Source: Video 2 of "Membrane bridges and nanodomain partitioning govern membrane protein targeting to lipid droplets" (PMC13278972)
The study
The authors track single molecules of membrane proteins in living human SUM159 breast cancer cells, to study how proteins made in the endoplasmic reticulum (ER) membrane behave there and on lipid droplets. LiveDrop is a hydrophobic hairpin taken from the enzyme GPAT4. In their RUSH system, LiveDrop carries a streptavidin-binding peptide (SBP) and is held by a hook in the ER membrane; adding biotin frees it.

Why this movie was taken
It follows SBP-LiveDrop after biotin release. Magenta is SBP-LiveDrop, sparsely labelled through its Halo tag so that single molecules can be seen; green is BODIPY, which stains lipid droplets. There is no separate ER marker. One panel, HILO illumination, continuous imaging at about 30 frames per second; the printed clock runs from 0 to 59.272 s. Scale bar 10 µm. The delay between biotin addition and time 0 is not stated, nor is whether the magenta display shows single frames or signal accumulated over time.

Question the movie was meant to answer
After release, where are the SBP-LiveDrop molecules found, and how do they move relative to the lipid droplets?

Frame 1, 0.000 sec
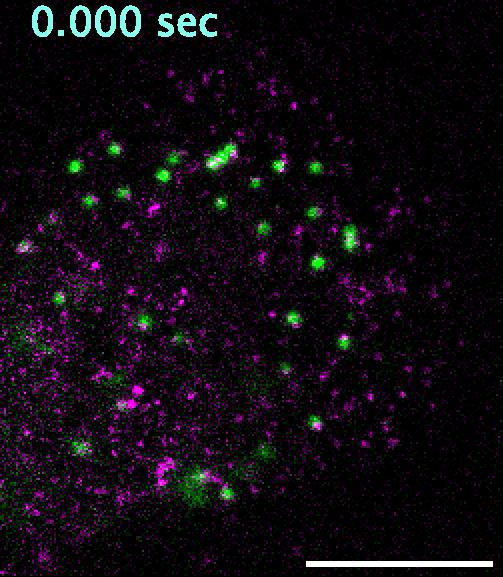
Lipid droplets store neutral lipid, mainly triglyceride, beneath a single phospholipid layer, and they form from the ER, to which many stay joined by membrane bridges. LiveDrop, the GPAT4 hairpin, enters and leaves the membrane on its cytosolic side, so it can sit in both the ER bilayer and the droplet monolayer. From other work, such hairpins can diffuse in the ER, cross a bridge and accumulate on droplets, where they are thought to be more stable. Here the streptavidin hook held SBP-LiveDrop in the ER until biotin took the hook's binding sites. The experiment asks where freed molecules go and whether the droplet surface changes their motion.

At clock zero, this cell holds a few dozen scattered BODIPY-stained droplets, mostly compact and about a micrometre or less across, with some touching or closely spaced. SBP-LiveDrop is already in two places: many spots lie between droplets, probably in the ER, and some overlap BODIPY, so some molecules have probably reached droplets. Overlap within the resolution limit could also be ER pressed against a droplet. The brightest off-droplet patches may be several molecules or aggregates. One frame cannot distinguish bound molecules from passing ones; that requires following their motion.

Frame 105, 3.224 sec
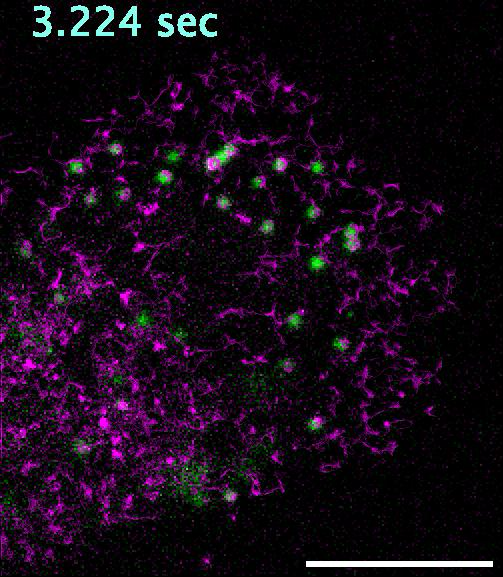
SBP-LiveDrop molecules outside the droplets are moving along the membrane. Over these three seconds, spots at the cell edge lengthen progressively into thin, bent, sometimes branching streaks, many 1–3 µm long. Such progressive lengthening means the display probably accumulates recent positions, so the streaks are best read as paths, some of which may combine several molecules. At the thin edge they follow narrow, interrupted lines, as expected if molecules diffuse along ER tubules. Toward the thicker cell interior, paths overlap too densely to separate.

On droplets the pattern differs: LiveDrop signal stays within the droplet outline, and one droplet in the elongated cluster now has a rim of it around a BODIPY core. Molecules there are probably moving around the closed monolayer. Overlap is clearer on many droplets, but accumulated positions could produce this without new arrivals. At least one bright droplet still shows little LiveDrop, so occupancy varies. The droplets barely move, so the long paths are not carried by them.

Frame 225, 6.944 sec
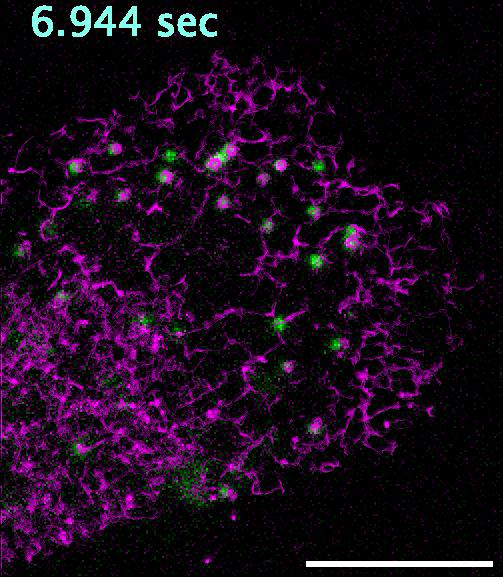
SBP-LiveDrop molecules are tracing out the ER itself. At the thin cell edge, separate paths have joined into branching lines that meet at three-way junctions and close into polygons, the layout of peripheral tubular ER in other cells. This strengthens the ER reading: many molecules sample the same tubules, and their summed positions fill in the network, which need not itself be growing. In the interior, paths merge into a dense mesh, probably stacked or crowded ER. Many bright interior patches fade, leaving fainter traces, so most were probably not stable aggregates; molecules may have moved on or bleached.

LiveDrop on many droplets remains compact, consistent with molecules retained on the surface. It now outweighs BODIPY on several, but dense stored LiveDrop signal partly hides the BODIPY beneath it, so this is not loss of lipid. Other droplets still carry little LiveDrop and keep their BODIPY brightness. One droplet shifts about 0.8 µm and ends where ER paths meet, and a path runs up to another; these could be ER–droplet contacts, but no crossing is resolved.

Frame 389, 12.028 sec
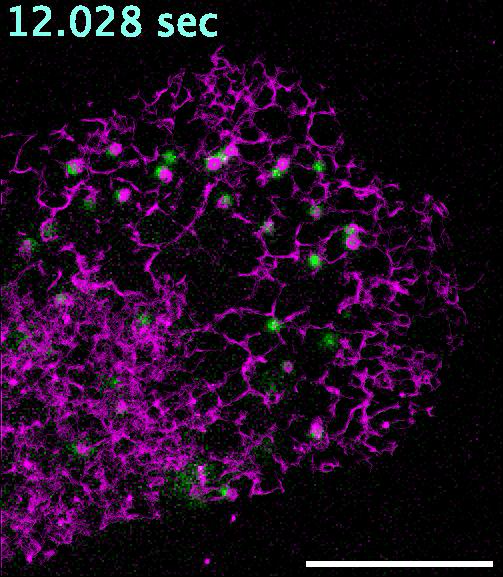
SBP-LiveDrop molecules keep exploring the ER while the droplet-associated signal stays confined. Over these five seconds the gaps between paths fill in: a long tubule running inward from the droplet cluster becomes continuous, and more polygons close at the cell edge. New visits mostly retrace or extend existing lines, so the network is probably being sampled more completely rather than growing, although stored paths would hide a tubule that moved away. The interior mesh also becomes denser, with small unvisited gaps that organelles may occupy. A fresh molecule appears as a brief bright spot, and the fainter path it leaves does not fade.

LiveDrop on several droplets strengthens into compact discs without spreading along neighbouring tubules. That fits retention on the monolayer, but one droplet shows the limit of this evidence. Between about 7 and 8.5 s its BODIPY slides roughly 0.5 µm off a LiveDrop ring toward a loaded neighbour, and the ring, itself about 0.5 µm wide, stays behind. It probably records where molecules moved around the droplet surface earlier. Another bright droplet hardly moves yet has almost no LiveDrop, perhaps because it lacks an open ER bridge or because labelling is sparse.

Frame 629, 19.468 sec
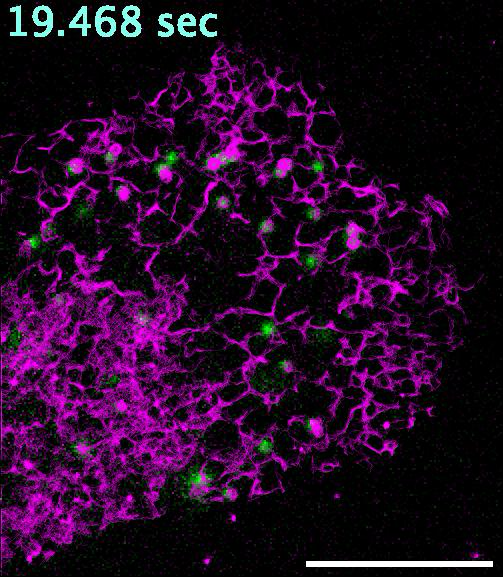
SBP-LiveDrop molecules keep travelling through the same ER, but fewer are now visible. In comparable ER at the cell edge, fresh spots appear less than half as often as between 3 and 7 s, probably because dye bleaches under continuous illumination. New visits still fall mainly on mapped tubules and fill some missing links. In the interior, sheet-like or crowded ER increasingly outlines small unvisited holes, probably sites of organelles or gaps in the membrane.

Some droplets in the elongated cluster carry denser, still compact LiveDrop, as expected if molecules circulate on a closed monolayer and rarely leave. The droplet near the ER junction has drifted about 0.3 µm more and remains LiveDrop-poor, although its earlier travel would have spread any positions recorded on it. A nearly stationary droplet is more telling: it also stays poor, so it may lack an open bridge. In an ER polygon, another droplet steps about 0.6 µm off its LiveDrop spot by 14–15 s and is back on it by 19 s, supporting the idea that offsets show older positions. A BODIPY spot appearing near the lower cell edge probably entered focus, since a droplet is unlikely to form this fast.

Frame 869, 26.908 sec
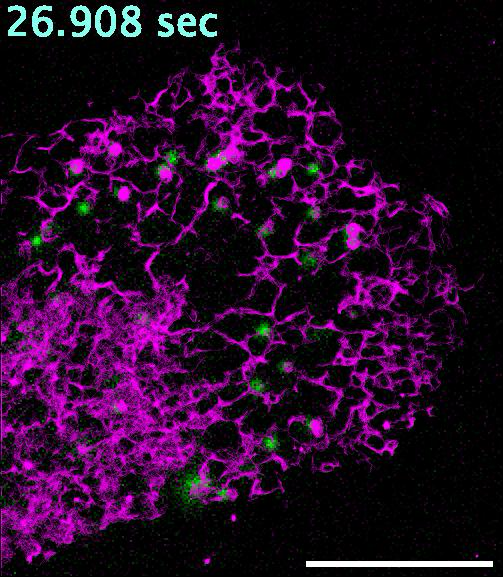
Few fresh SBP-LiveDrop molecules now cross the ER, and they mainly add visits to membrane already mapped. The interior mesh thickens slightly, and a few new links close polygons near the upper cell edge and beside the droplet at the ER junction. Because old positions stay displayed, retracted tubules would remain visible; only the lack of extensive new paths argues against much remodelling, and that argument weakens as visible molecules become scarce.

Lipid droplets are probably also moving in depth. A broad BODIPY haze between ER tubules gives way to a compact droplet at its margin, and a faint droplet on the opposite side of the cell sharpens, while others blur or dim. Both newly sharp droplets carry little LiveDrop, but they may have been in focus too briefly to collect positions. The junction droplet has been visible for longer, shifts only about 0.25 µm and remains LiveDrop-poor. In the ER polygon, the droplet that had already stepped off its LiveDrop spot and back does so again, leaving at about 22 s and overlapping it once more by 27 s. Loaded droplets keep compact discs, but dense stored signal hides BODIPY beneath it, so a disc that seems to outlast its droplet may simply cover it.

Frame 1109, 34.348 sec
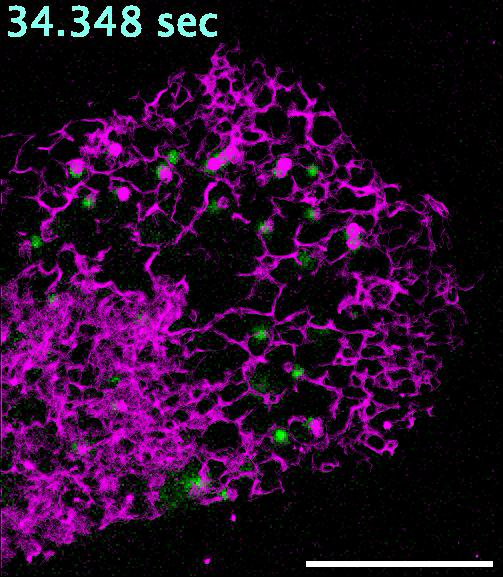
Several lipid droplets shift while few fresh SBP-LiveDrop molecules remain visible, and the shifts separate past from present positions. The droplet in the ER polygon again leaves its LiveDrop spot, moving about 0.7 µm by 28.5 s and staying away, so that a LiveDrop ring, roughly 0.5 µm wide, is exposed where it had been. A similar ring sits beside a droplet just below the elongated cluster, which now lies about 0.5 µm from where it was at 19 s. The rings are probably old positions still displayed, recorded as molecules moved around the droplet surface, though ER curled around the droplet could look alike. No comparable ring forms at the first droplet's new site, as expected if its few labelled molecules have bleached or left.

Persistent discs alone therefore say where LiveDrop has been, not that it is still there. Another droplet moves about 0.7 µm and brightens yet gains little LiveDrop, and the junction droplet also stays poor, but with fewer visible molecules such late absences mean less than early ones. A third blurs, probably leaving focus, as paths increasingly outline the ER polygon around it. Most other tubules show no new path.

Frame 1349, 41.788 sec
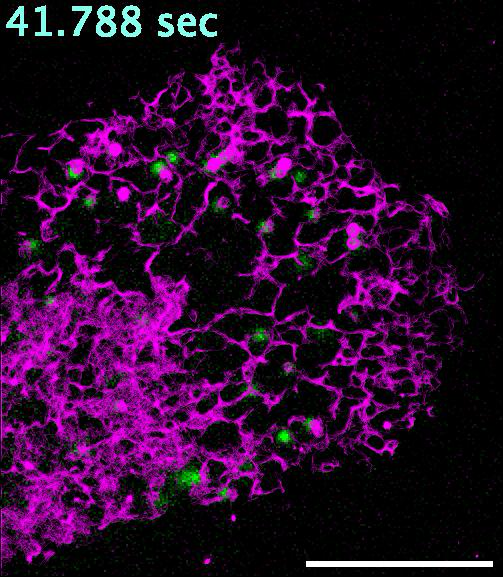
The droplet in the ER polygon moves back toward the LiveDrop ring it had left, which supports reading the ring as an earlier droplet position. It returns about 0.5 µm after 38 s, and its now dim BODIPY again overlaps the ring. It has shuttled between much the same two places before, so it is perhaps loosely tethered, for example by an ER contact, although confined jiggling or ER curled around a docking site would look similar. The droplet below the elongated cluster does not return; it stays about 0.4–0.5 µm from its ring's centre.

Elsewhere, a LiveDrop-poor droplet among the upper ER polygons moves about 0.8 µm, mostly between 36 and 39 s, and stays poor, while another slips partly off its compact LiveDrop disc. The hazy droplet inside an ER polygon sharpens beside a tubule junction, then fades; it probably crossed the focal plane, and no LiveDrop transfer is visible. A droplet at the lower cell edge brightens without gaining a disc. The ER map hardly changes because fresh molecules have become rare; the few that appear still fall mainly on mapped membrane. The cause is probably bleaching, so the missing transfers are weak evidence.

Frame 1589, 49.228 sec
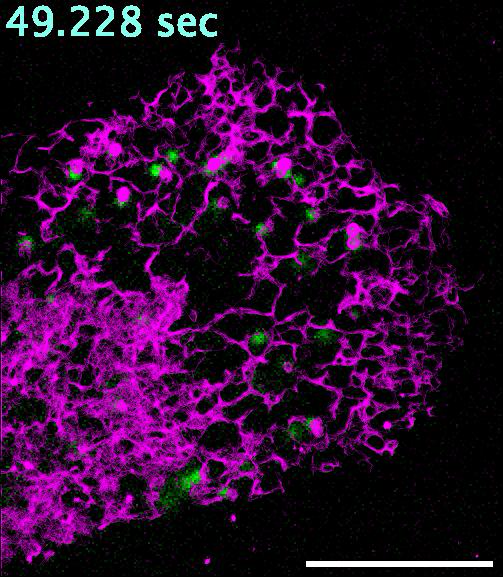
Lipid droplets keep shifting sideways and in depth, while SBP-LiveDrop adds almost nothing to the mapped ER. Near the lower cell edge, a bright droplet dims and broadens, fastest between about 43 and 44 s and further until 47 s. By the end its BODIPY centre lies roughly 0.6 µm closer to a neighbouring LiveDrop-loaded droplet. It probably left focus as it moved, since lipid could hardly be consumed so quickly. It gains no LiveDrop, but labelled molecules are by now too rare for this to rule out transfer.

Inside an ER polygon, BODIPY overlaps a small LiveDrop ring for most of the interval, then nearly disappears from it. The droplet may have moved through focus as well as sideways, so its earlier returns need not mean a tether. The ring remains as stored positions. The junction droplet stays LiveDrop-poor despite nearby ER. Compact discs elsewhere persist but hardly grow. Fresh LiveDrop spots are now almost absent both on them and across the thin ER, so the discs mainly record past visits; dense stored signal could still hide an occasional molecule.

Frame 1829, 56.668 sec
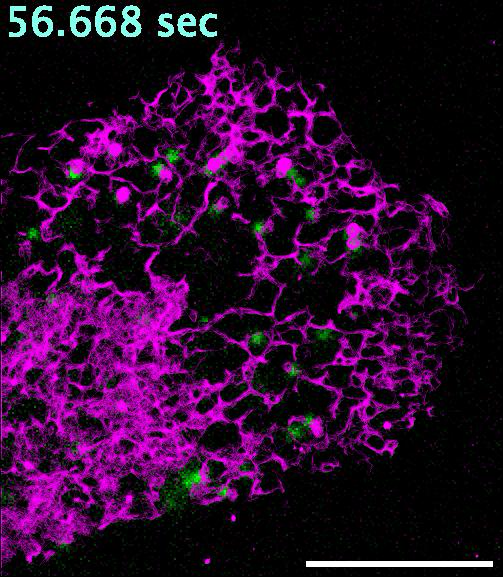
SBP-LiveDrop leaves the mapped ER almost unchanged, while lipid droplets keep moving around their stored LiveDrop positions. Near the ER polygons on the far side of the cell, a droplet that overlapped a small LiveDrop patch moves about 0.6 µm between roughly 50 and 53 s and stays there. The patch remains behind and none forms at the new site, so it is probably a record of earlier positions, and few labelled molecules may still be active on that droplet.

Inside the lower ER polygon, BODIPY returns to the small ring, fades and then reappears beside it, close to where it lay between 28 and 38 s. These repeated visits to the same two places support confinement or loose tethering, though movement through focus still fits. Elsewhere a faint BODIPY spot emerges about 0.6 µm from another tiny ring, perhaps the droplet that produced it.

Across the movie, LiveDrop's long, branching ER paths contrast with compact signal on some droplets, consistent with confined surface motion, but no ER-to-droplet crossing was resolved.

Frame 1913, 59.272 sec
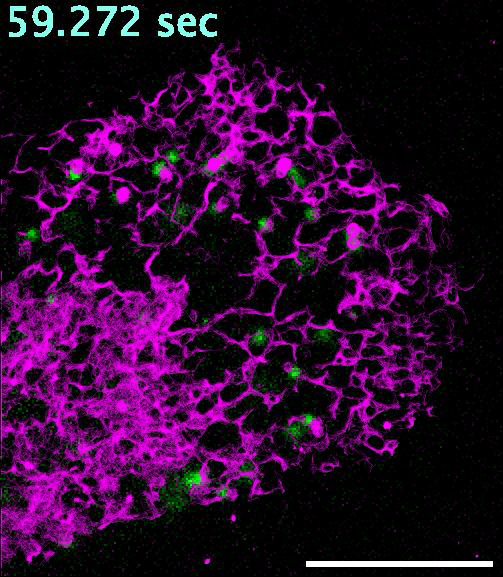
SBP-LiveDrop adds no clear new ER paths in these last 2.6 s. Fresh molecules have become very rare, probably because the dye has bleached, so the map has stopped growing for lack of visible molecules and need not be complete. Lipid droplets still make small local movements. Among the upper ER polygons, one droplet shifts about 0.3 µm toward a LiveDrop patch beside it, mostly in the last second. The droplet in the lower polygon stays beside its small ring and brightens against an ER tubule, probably coming into better focus. Staying so close fits confinement or loose tethering, but does not show a membrane bridge.

The junction droplet remains LiveDrop-poor, while other droplets keep compact discs as stored records. Overall, LiveDrop explores the ER widely and has confined signal on only some droplets. Their uneven loading may reflect differences in ER access, but sparse labelling, bleaching, focus and stored positions leave the transfer route and residence time unresolved.

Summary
The ER and lipid droplets offer LiveDrop two connected membranes: a bilayer network and closed monolayers around stored lipid. From other work, LiveDrop can reach droplets as they form at ER assembly sites (PMC9481466), and hairpin proteins prefer the monolayer (PMC7414839). At 0 s, freed SBP-LiveDrop already lies between droplets and overlaps some of them, so any earlier loading was missed. By 3 s, molecules outside droplets trace long, branching paths. By 7–12 s, these join into tubules, three-way junctions and polygons at the cell edge, with dense, crowded or sheet-like ER in the interior. Links fill in until about 27 s. Fresh molecules become steadily rarer, about tenfold by 20–37 s and 40-fold by 37–59 s in comparable thin ER, probably through bleaching, so the later stillness of the map is mostly loss of visible molecules. On some droplets LiveDrop forms compact discs or rims; others remain poor. From 7 s onward, droplets shift sideways and in depth, some leaving or revisiting LiveDrop rings. Those rings, and paths that never fade, show that the display adds stored positions to the fresh spots, so persistent signal need not mean that molecules are still present.

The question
The movie answers partly. SBP-LiveDrop is found both in an ER-like network and on a subset of droplets. In the ER, molecules move along extended, branching paths (3.224–12.028 s); at droplets, signal is confined to compact discs or rims, as expected for movement around a closed monolayer. Fresh signal supports this: in the first 5 s, three well-loaded droplet sites show it in at least 90% of sampled frames, against about 40% for equally small patches of thin ER. Droplet displacement does not explain the long ER paths. Discs after about 35 s are mainly records. Individual droplet trajectories, diffusion speeds, residence times and ER-to-droplet crossings are not resolved. There is no ER marker here, but in the study's companion movie LiveDrop paths overlie a marked ER.

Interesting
1. Droplets load unevenly: several have dense discs by 12 s, while others stay LiveDrop-poor, including one that moves less than about 0.3 µm all movie. The junction droplet is a weaker case, because it drifts about 2 µm and would spread its record. ER bridges or monolayer composition may differ. The difference is fairly certain, its cause is not, and absence late in the movie means little. Denser labelling, an ER marker and correlative electron tomography could test for bridges.

2. One droplet in an ER polygon repeatedly leaves and regains the same spot, standing 0.5–0.8 µm away at about 14–17, 22–24, 28–39 and 57–59 s, in much the same direction each time. This suggests loose tethering or a confined space. Confidence is moderate, because it also moves through focus. Three-dimensional tracking with an ER marker, with and without depletion of seipin or other contact proteins, could separate these.

3. A compact LiveDrop spot near the cell edge lacks visible BODIPY. Fresh signal flickers there until about 30 s and then stops, so only its stored record lasts to 59 s. It could be a trapped molecule, a nascent droplet too small for BODIPY to reveal, or stuck dye, since similar spots lie outside the cell. Confidence is low. Raw single-frame tracks, a dye-only control and a sensitive nascent-droplet marker would help.

